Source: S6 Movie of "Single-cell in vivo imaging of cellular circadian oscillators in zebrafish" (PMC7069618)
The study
The authors made a transgenic zebrafish line, Tg(nr1d1:VNP), in which the promoter of the core clock gene nr1d1 drives a short-lived, nuclear-localised fluorescent protein (Venus-NLS-PEST), and use it to follow clock-gene expression in single cells of living larvae.

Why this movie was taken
It is one of six pineal gland series from larvae raised under a 12 h light/12 h dark cycle (LD fish 2). Green is the VNP reporter. The same fish was imaged live from the dorsal side by two-photon microscopy every 12 h, anaesthetised for each session and freed between sessions. Seven image stacks are shown side by side, left to right: 3.5, 4.0, 4.5, 5.0, 5.5, 6.0 and 6.5 days postfertilization; half-days are dusk (ZT12), whole days dawn (ZT0). Playback appears to step through depth in all stacks together, not through time. Slanted black edges probably come from 3D alignment of the stacks. Depth step and scale are not given.

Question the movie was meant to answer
How does reporter signal in individual pineal cells compare across times of day and ages, and do the cells behave alike?

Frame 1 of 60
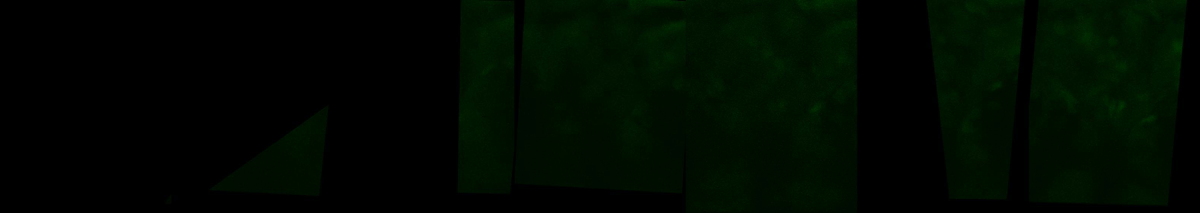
The pineal gland sits at the dorsal midline of the larval forebrain, just under the skin, and in zebrafish it is both a light sensor and a clock. From other work, it contains rod-like and cone-like photoreceptors with associated projection neurons, is directly photoreceptive and secretes melatonin (PMC4958332). In each clock cell, Clock/Bmal activators drive nr1d1 until Per and Cry proteins shut them down; Nr1d1 in turn represses bmal1. Because VNP is degraded quickly and held in the nucleus, its level should follow recent nr1d1 promoter activity, with some lag, cell by cell. The seven sessions can therefore test whether cells rise and fall together between dusk and dawn, and whether a developmental trend underlies that rhythm.

At this end of the stacks, no cell shows a bright nuclear reporter signal. At 6.5 days a few weak, nucleus-sized profiles already lie near the midline, with fainter ones at 5.5 and 6.0; they could be superficial VNP cells or autofluorescence, perhaps from overlying skin. The rest is haze, so the plane probably lies outside the main cell cluster. The 3.5-day stack contributes essentially no tissue here, the 4.0-day stack only a corner and the 4.5- and 6.0-day stacks only strips, so these differences say nothing yet about circadian phase.

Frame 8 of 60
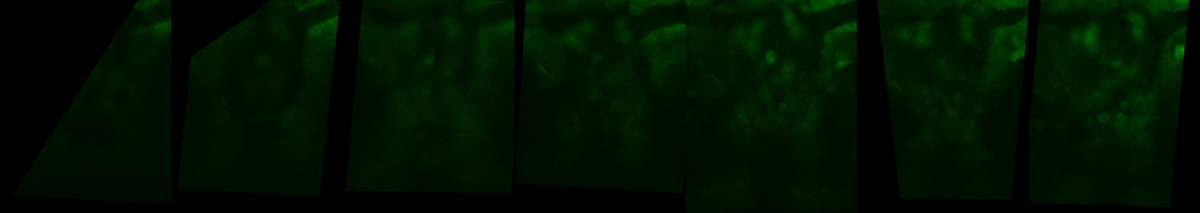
Individual cells now begin to stand out as the optical plane moves through the tissue; their brightening here is a change of depth, not of gene expression. Near the midline at 5.5, 6.0 and 6.5 days, some of the earlier haze resolves into a cluster of small rounded profiles, strongest at 6.5 days. That favours VNP-filled nuclei over pure autofluorescence, though the broader patches and the curved band beside them could still be skin or neighbouring brain.

One compact nucleus stands out at 5.5 days. A spot in the matching position is visible at 4.5 days and fainter at 4.0 and 5.0 days, so it may be one cell with more recent nr1d1 promoter activity at dusk than at dawn. Imperfect alignment could produce the same difference. The cluster is hardly visible at 3.5 and 4.0 days, which hints at rising expression with age, but those stacks are still cropped and may sample another level.

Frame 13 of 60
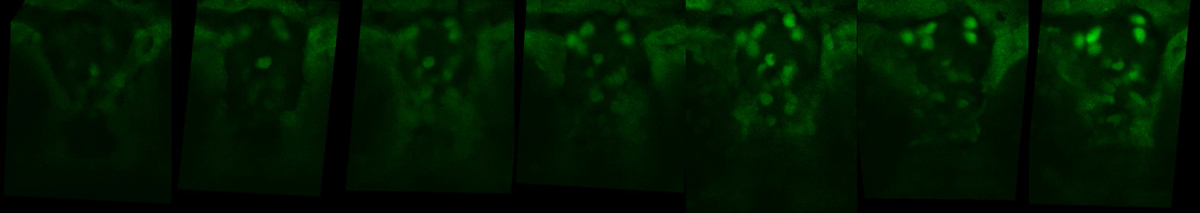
Single pineal-region cells now show recent nr1d1 promoter activity as compact, VNP-filled nuclei in several stacks. Spots that were diffuse at the previous depth sharpen step by step while keeping their positions, so much of the haze was out-of-focus nuclei. The small superficial cluster at 6.0 days has meanwhile left focus. The broad bands beside the cells stay diffuse and are probably neighbouring tissue.

The cells do not look alike at this depth. Two nuclear groups flanking the midline are clear from 5.0 days on and bright at 6.0 days, a dawn. At 4.0 and 4.5 days they are blurred and still brightening with depth, so their low level there may only mean that the plane has not reached them. The nuclei farther along the midline are stronger at 5.5 and 6.5 days than at 6.0, closer to a dusk-high pattern. Age and time of day may therefore weigh differently on different cells, perhaps by cell type.

The compact midline nucleus is brightest at 5.5 days and only about 55–60% as bright at 4.0, 4.5 and 5.0 alike, so at this depth it shows no clear dusk–dawn difference in the younger larva. At 3.5 days, now nearly uncropped, only a few weak nuclei appear, which fits expression rising with age.

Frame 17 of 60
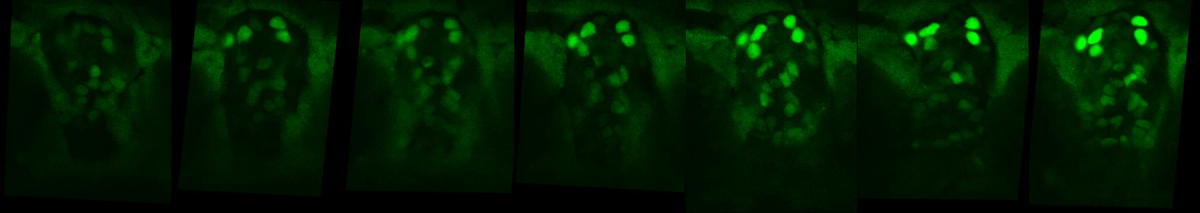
The flanking cells are strong recent users of the nr1d1 promoter as early as 4.0 days: as the plane deepens, their nuclei there sharpen and brighten. They stay weak at 3.5 days and moderate at 4.5, and are brightest at 6.0 and 6.5, where some look saturated. That suggests a rise with age and leaves open a modest dawn preference in the younger fish.

Most midline cells keep a different pattern. A cluster of them now resolves even at 3.5 days, a dusk, while most counterparts look faint at 4.0 and 6.0, both dawns, and many are clear at 5.5 and 6.5. This strengthens the dusk-high reading for this group, superimposed on a rise with age. One midline nucleus is an exception: at 6.0 it sharpens to a level slightly above its counterpart at 5.5, so neighbours along the midline also differ. The groups probably differ in cell type or clock phase, but the reporter alone cannot say which.

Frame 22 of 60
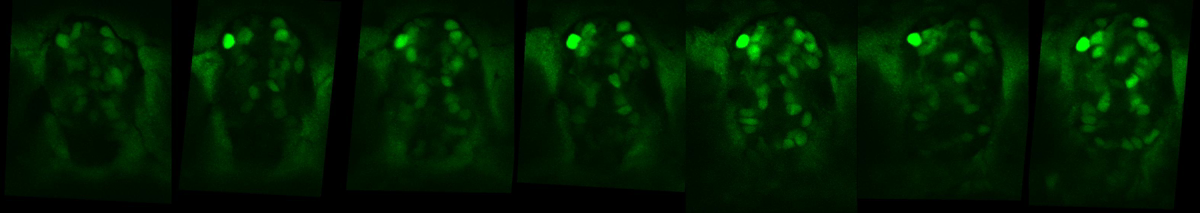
The pineal cells now look like a vesicle wall: at 5.5 and 6.5 days, narrow VNP-filled nuclei line up in an arc at the end opposite the bright flanking groups, around a darker interior. They are probably photoreceptors or supporting cells arranged around the pineal lumen, though shape alone cannot identify them. These arc cells are much dimmer at 6.0 days and faint at 5.0, both dawns, which extends the dusk-high pattern to this part of the gland. Age matters too: at 4.5 days, a dusk, only a few faint arc nuclei show, and at 3.5 none. The dawn dimming is not universal: at 6.0, two central nuclei remain clear, one fading as another comes into focus.

Most flanking nuclei dim as the plane passes below them. One of them, never saturated at the younger ages, was about a quarter weaker at its sharpest level at 4.5 days than at 4.0, and a third weaker than at 5.0, which supports a dawn preference. A neighbouring group's outermost nucleus stays intense from 4.0 days on, at dawn and dusk alike. At 3.5 days its likely counterpart is only moderate. It is already saturated at 4.0 and 5.0, which would hide any rhythm.

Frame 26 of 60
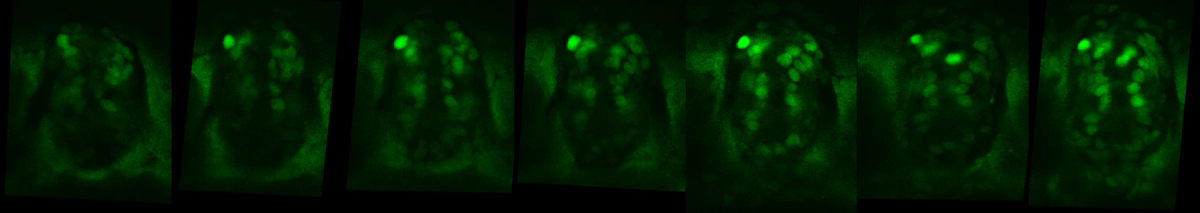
The gland's wall continues at this level as two rows of VNP-filled nuclei on either side of a dark midline strip, clearest at 5.5 and 6.5 days. The strip is probably lumen or nucleus-free cell processes, since in another teleost, the salmon, pineal photoreceptors extend their outer segments into the lumen (PMC13243063). These row cells keep the dusk-high pattern: they come into focus at 6.0 days too, but dimmer than at either neighbouring dusk. Along the arc, the first nuclei fade with depth while others sharpen, and at 4.5 and 5.0 days a row of faint arc nuclei now resolves, slightly brighter at the 4.5-day dusk.

A group on one side of the gland resolves into tightly packed nuclei in nearly every stack. Its cells are detectable at the 5.0-day dawn but clearly dimmer there than at 5.5, and weak again at 6.0, so they share the dusk-high pattern. Two nuclei between the flanking groups grow intense at 6.0 while the row cells around them are weak, again arguing against uniform behaviour.

The persistently bright flanking nucleus shrinks and dims at 6.0 and 6.5 while remaining strong at 5.5. Because its neighbour sharpens as it fades at 6.0, this is probably the plane leaving the nucleus, so small depth offsets still limit comparisons of single nuclei.

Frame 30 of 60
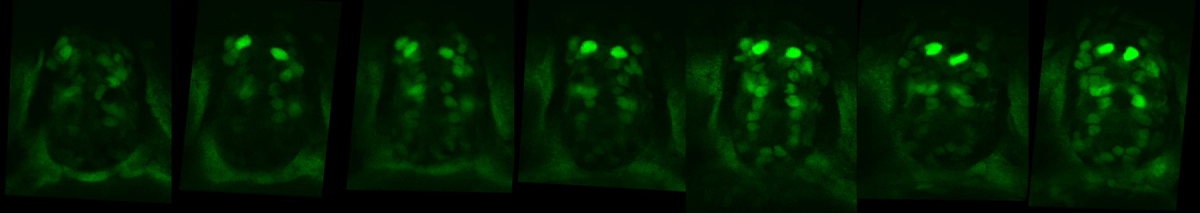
Two cells flanking the midline, at the end of the gland opposite the arc, now stand out as a matched pair with strong recent nr1d1 promoter activity. Their VNP-filled nuclei sharpen as the plane enters them, while the formerly brightest neighbour dims as the plane leaves it. The pair is intense at 4.0 and 5.0 days, both dawns, weaker at the 4.5-day dusk, and has no comparably bright counterpart at 3.5. From 5.5 days on it is bright in every session, perhaps because expression has risen with age or saturation hides the rhythm.

Row and arc cells in the same planes show the reverse: at 6.0 days they are dim beside the intense pair, and at both neighbouring dusks they are bright. A general loss of signal at dawn cannot explain that, so the cells probably differ in clock phase or in how strongly they use the promoter. The arc continues at this depth, with new nuclei resolving along it at 5.5 and 6.5 days.

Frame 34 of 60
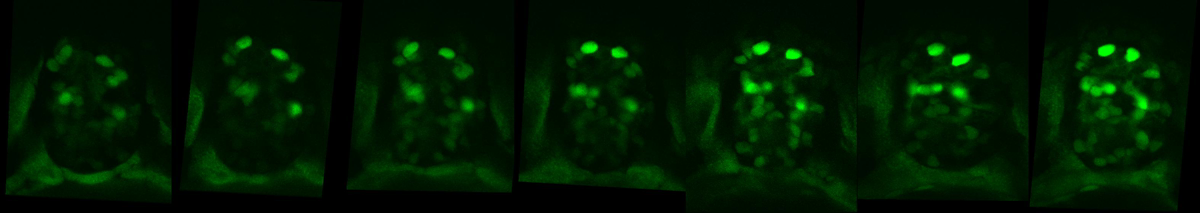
A second set of cells with strong recent nr1d1 promoter activity lies deeper in the gland, about midway along each side. Their nuclei sharpen from haze in most stacks, though the left-side group is still blurred at 4.0 and 4.5 days. At 6.0 days, a dawn, they are much brighter than the surrounding nuclei, which look dim compared with both neighbouring dusks. Like the flanking pair, these cells do not follow the general dusk-high pattern, but a counterpart is also clear at the 3.5-day dusk, so high expression at all hours is as likely as a dawn peak.

At 5.5 days, dimmer nuclei now appear within the dark midline strip, so the plane is probably reaching the lumen floor. A faint thread runs outward from one bright cell at 6.0, perhaps a neurite holding leaked reporter.

A moderate counterpart of one flanking-pair cell now resolves at 3.5, so its apparent absence earlier was at least partly a depth offset.

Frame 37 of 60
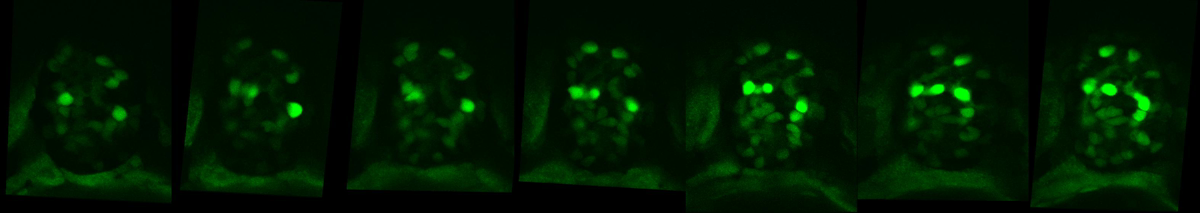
The mid-gland cells now emerge as strong nr1d1 promoter users in every session, dawn and dusk. As the plane enters them, their VNP-filled nuclei sharpen on both sides, and even at 3.5 days one per side stands out against very dim neighbours. One of these cells is clearly weaker at 3.5 days but close to saturation in every later stack, at 4.5 as well as at 4.0 and 5.0, so it shows no clear dawn or dusk peak. This favours high expression at all hours, though saturation could hide a rhythm. These cells may be a distinct type, or simply have a high baseline.

On the other side at 5.5 days, the blurred group separates into two intense nuclei with a third between them that is still sharpening, so its lower level cannot yet be compared. Elongated nuclei also resolve between the rows, supporting the lumen-floor reading; their counterparts at 6.0 remain dimmer, consistent with a dusk-high pattern. The flanking pair fades in nearly all stacks together, as expected when the plane leaves those cells.

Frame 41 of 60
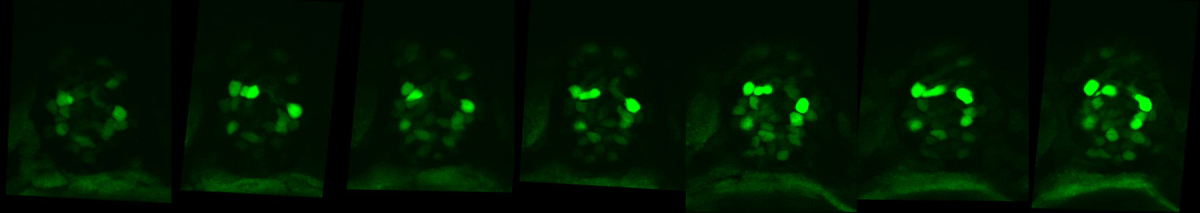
The mid-gland cells now look like strong nr1d1 users whose level climbs with age rather than alternating between dawn and dusk. As the plane deepens, the nucleus on one side at 5.0 days grows to saturation, and at its sharpest level the same cell is at or near saturation at 4.0 and 4.5 too, while at 3.5 it stays lower, near 70% of that level. On the other side, the outer of two bright nuclei is not saturated at the younger ages: it is equal at the 4.0-day dawn and the 4.5-day dusk, then about half as strong again at 5.0. So the step up between 4.5 and 5.0 is real, but no fall at dusk accompanies it. From 5.5 days on, saturation would hide any rhythm.

At 5.5 days the nucleus between the two intense ones becomes as bright as they are, so all three are strong users. At 6.5 days the outer nucleus comes into full focus beside its bright partner, with a thin, dimmer profile between them, probably the edge of a third nucleus or a cell process. The elongated midline nuclei fade there as rounder, deeper ones appear, suggesting the plane is passing below the lumen floor. Those deeper nuclei remain weaker at 6.0 than at the neighbouring dusks.

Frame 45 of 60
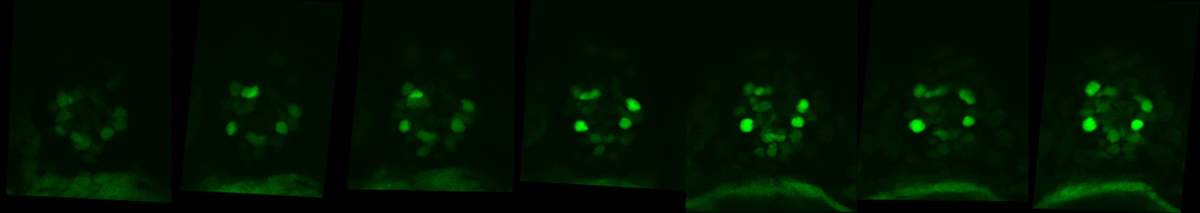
A third matched pair of strong nr1d1 promoter users now comes into view, nearer the arc end of the gland than the mid-gland cells. In these two cells, one per side, the VNP-filled nuclei are compact; one is intense from 5.0 days on, its partner only from 5.5. At 6.0 days one sharpens from haze while the other is already passing its brightest level, so they lie at slightly different depths. The mid-gland nuclei fade in every stack as the plane leaves them.

Taken at its sharpest level, the stronger cell rises steadily from 3.5 through 4.0 and 4.5 to 5.0 days, with no fall at the 4.5-day dusk; its partner is nearly level between 4.0 and 4.5. A rise with age therefore explains most of the change. Against a midline cell that comes into focus at the same depth, however, the stronger cell is about 2.0, 2.8 and 2.2 times as bright at the 4.0-, 5.0- and 6.0-day dawns, but only 1.2 and 1.8 times at the 3.5- and 4.5-day dusks and at least 1.7 and 1.6 times at 5.5 and 6.5, where saturation caps it. Neighbouring cells thus seem to differ in daily bias.

The gland's core looks nearly empty at 6.0 but holds dim nuclei at 5.5 and 6.5. Its darkness at this depth could reflect low dawn expression, a depth offset or both, rather than open lumen.

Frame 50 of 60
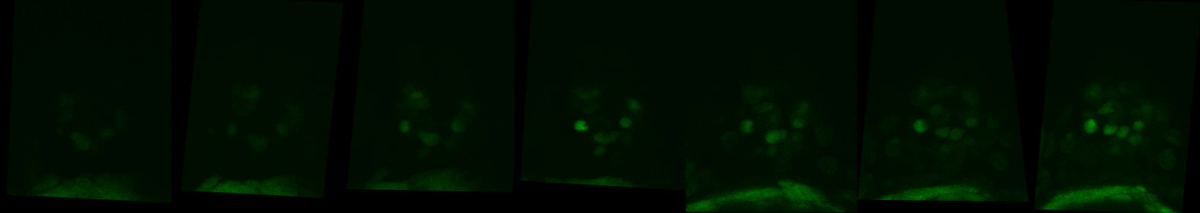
The optical plane is leaving the ventral part of the pineal, so its cells fade in nearly every stack together; this is depth, not clock-driven loss of VNP. A few deeper cells resolve along the midline between the third pair, most clearly three nuclei at 6.5 days. Two weaker counterparts appear at 6.0, so the empty core there was partly a depth effect. Around them at 5.5 to 6.5 days, larger and much paler nuclei begin to show.

The order of fading says little about the clock. At 3.5 days, a dusk, a midline cell outlasts the third pair, and at 5.5 the midline cells match or slightly exceed it, while at the 4.0- and 5.0-day dawns one cell of the pair is clearly stronger. But that cell also stays ahead of the midline at the 4.5- and 6.5-day dusks, and it was sharpest at slightly different levels in different stacks. It looks brighter at 5.0 than at 5.5 here, although at its sharpest level it was no brighter, so the difference comes from a small depth offset.

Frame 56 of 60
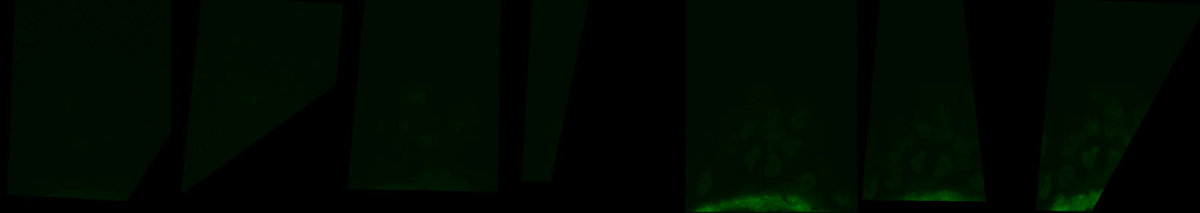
The pineal's strong nr1d1 promoter users have now nearly all passed out of focus, exposing cells with much weaker promoter activity. At 5.5, 6.0 and 6.5 days, pale nuclei, roughly one and a half times the area of the compact ones, become outlined as the compact VNP-filled ones fade; at 6.5 one emerges just beside a small bright nucleus as that nucleus dims. Their size and low signal suggest another cell type, perhaps ventral pineal neurons or brain cells such as those of the habenular nuclei, which flank the pineal (PMC4958332). They look similar at the 6.0-day dawn and the neighbouring dusks, so no clear daily rhythm shows, though signal this faint could hide one.

One cell of the third pair fades last at 5.0 days, outlasting the midline cells, whereas at 5.5 both dim more nearly together. At their sharpest levels that cell was no brighter at 5.0 than at 5.5, so this order of fading tells more about depth than about the clock. The nearly blank 3.5- and 4.0-day stacks, and the 5.0-day stack cropped to a sliver, cannot now be read as low expression.

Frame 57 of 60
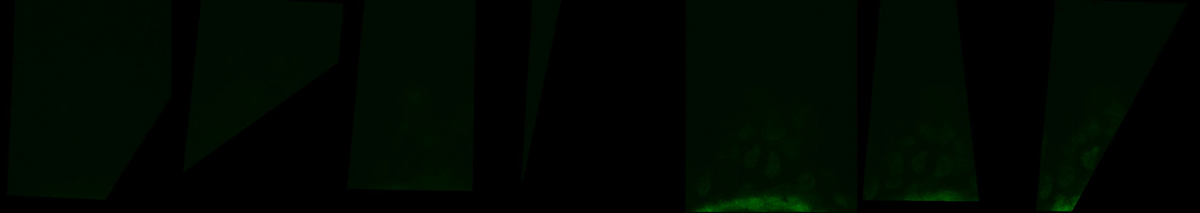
The deep, weakly expressing cells persist essentially unchanged over this small depth step, which tells us they form a layer of large nuclei rather than blurred remnants of the bright cells above. At 5.5 and 6.0 days many have a rounded outline with a dimmer interior. This could mean VNP is excluded from nucleoli or dense chromatin, or that some signal lies in a thin rim of cytoplasm. At 6.5 days one pale nucleus still carries a small brighter spot at its edge, probably the last of the compact nucleus above it.

At 4.5 days only a few faint, unoutlined spots remain, and they lie directly beneath the mid-gland, third-pair and midline cells, so they are probably blur from those cells. Whether this deep layer expresses nr1d1 in younger larvae therefore cannot be judged here. Levels remain similar between the 6.0-day dawn and the 5.5-day dusk, so any rhythm must be small or hidden by the weak signal. The diffuse patch at 4.0 days and the traces at 3.5 are too blurred or dim to compare, and at 6.5 cropping has removed neighbouring cells.

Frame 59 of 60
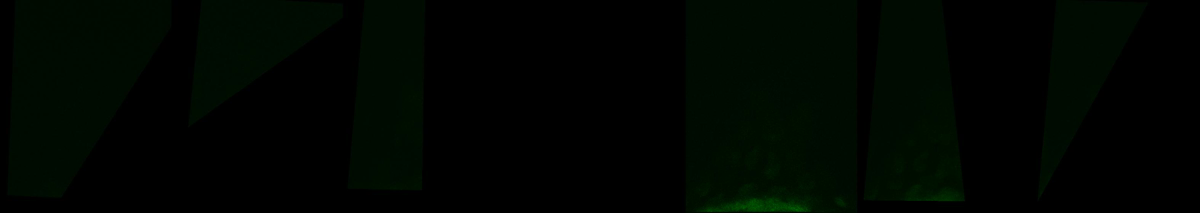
The layer of weakly expressing cells is now thinning out as the plane passes through it, so the fading reflects depth rather than clock-driven loss of VNP. At 5.5 and 6.0 days, the nuclei farthest from the bright curved band blur first, while those nearer it stay outlined but become smaller and dimmer, as expected when the plane nears their lower ends. This order suggests that the layer slopes, with its deepest cells beside the band. The band itself persists and resolves few distinct nuclei, so it could be densely packed expressing cells or autofluorescent tissue.

The fading proceeds similarly at the 5.5-day dusk and the 6.0-day dawn, so these cells still show no clear daily rhythm. Their counterparts at 6.5 days are lost mainly to cropping, and the 5.0-day stack has ended. At 3.5 to 4.5 days only faint haze remains, too little to judge age or time of day.

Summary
Pineal cells contain clocks that are entrained by light. In each cell, Clock/Bmal drives nr1d1 until Per/Cry proteins shut it down, so short-lived nuclear VNP reports recent promoter activity. The movie moves through depth, probably dorsal to ventral, with one fish at seven ages side by side, so brightening and fading between frames are focal changes. Time is read only across stacks.

Haze (frame 1) resolves into VNP-filled nuclei (frames 8–17), then a wall-like arc and rows (22–30). Matched bright cells appear at three levels: flanking pair (about 30–34), mid-gland cells (34–41) and third pair (45–50). Larger, pale nuclei follow (50–59).

When each nucleus is compared at its own sharpest level, the weaker cells, including most arc, row and midline cells, rise about 1.6-fold from 5.0 to 5.5 days, fall to about 0.6 at the 6.0-day dawn and recover at 6.5. The brightest cells follow another course: they step up from 3.5 to 4.0 and from 4.5 to 5.0 days, then saturate.

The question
Partly answered. Cells do not behave alike. About 85% of the matched weaker nuclei are dimmer at 6.0 than at 5.5 days, and over 90% brighten again at 6.5, while bright nuclei stay intense. Tissue around the gland does not dim at 6.0, which argues against a change of imaging brightness. From 4.5 to 5.0 days the bright nuclei all rise while the weaker ones do not change on average. The flanking pair dips by about 15–20% at the 4.5-day dusk relative to 4.0, while mid-gland cells show no such dip; surrounding tissue is brighter at 4.0 too, so this is only suggestive.

Signal rises with age up to 5.5 days. The weaker cells are about 1.5 times brighter at the 5.5-day dusk than at 4.5 but no brighter at 6.5.

A dusk-high majority is well supported in this fish from 5.0 days on. In two further fish of the study (LD fish 3 and xops:nfsB-mCherry fish 2), weaker cells also rise from dawn to dusk but mostly hold level to the next dawn, without the sharp fall at 6.0. A dawn-high minority is only suggested, because of rising expression and saturation. Two timepoints per day cannot give phase, and LD fish cannot separate clock from direct light effects. The series posted as LD fish 1 is identical to this one, so it is no independent replicate.

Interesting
1. The brightest cells form roughly mirror-image pairs at three levels (frames 34, 45, 50), and one mid-gland cell carries a thin process at 6.0 days (frame 34). They could be a distinct cell type with high nr1d1 promoter activity. I am confident of the arrangement, not of the identity. Labelling the same fish for rod-like, cone-like and projection-neuron markers would test it.

2. The arc cells are dusk-high from 4.5 days: their typical level is 46, 33, 80, 40 and 71 (arbitrary units) from 4.5 to 6.5 days. About nine already resolve, weakly, at 4.5, against three to six at 3.5 and 4.0, although flanking cells are bright by 4.0. So they probably switch on or mature later than the flanking cells rather than all being newly added. Moderately sure, since the faintest nuclei may be missed. Photoconverting a nuclear label at 3.5 days would mark older cells; a ubiquitous nuclear marker would correct for depth.

3. The pale, deep nuclei look similar at 5.5 and 6.0 days (frames 56–59), unlike the arc cells. They could be brain cells with weak or poorly synchronised clocks. Low confidence, because their signal is only about twice background, and younger stacks show none clearly. Higher-gain imaging every few hours in LD and constant darkness, with a neuronal marker, would tell.

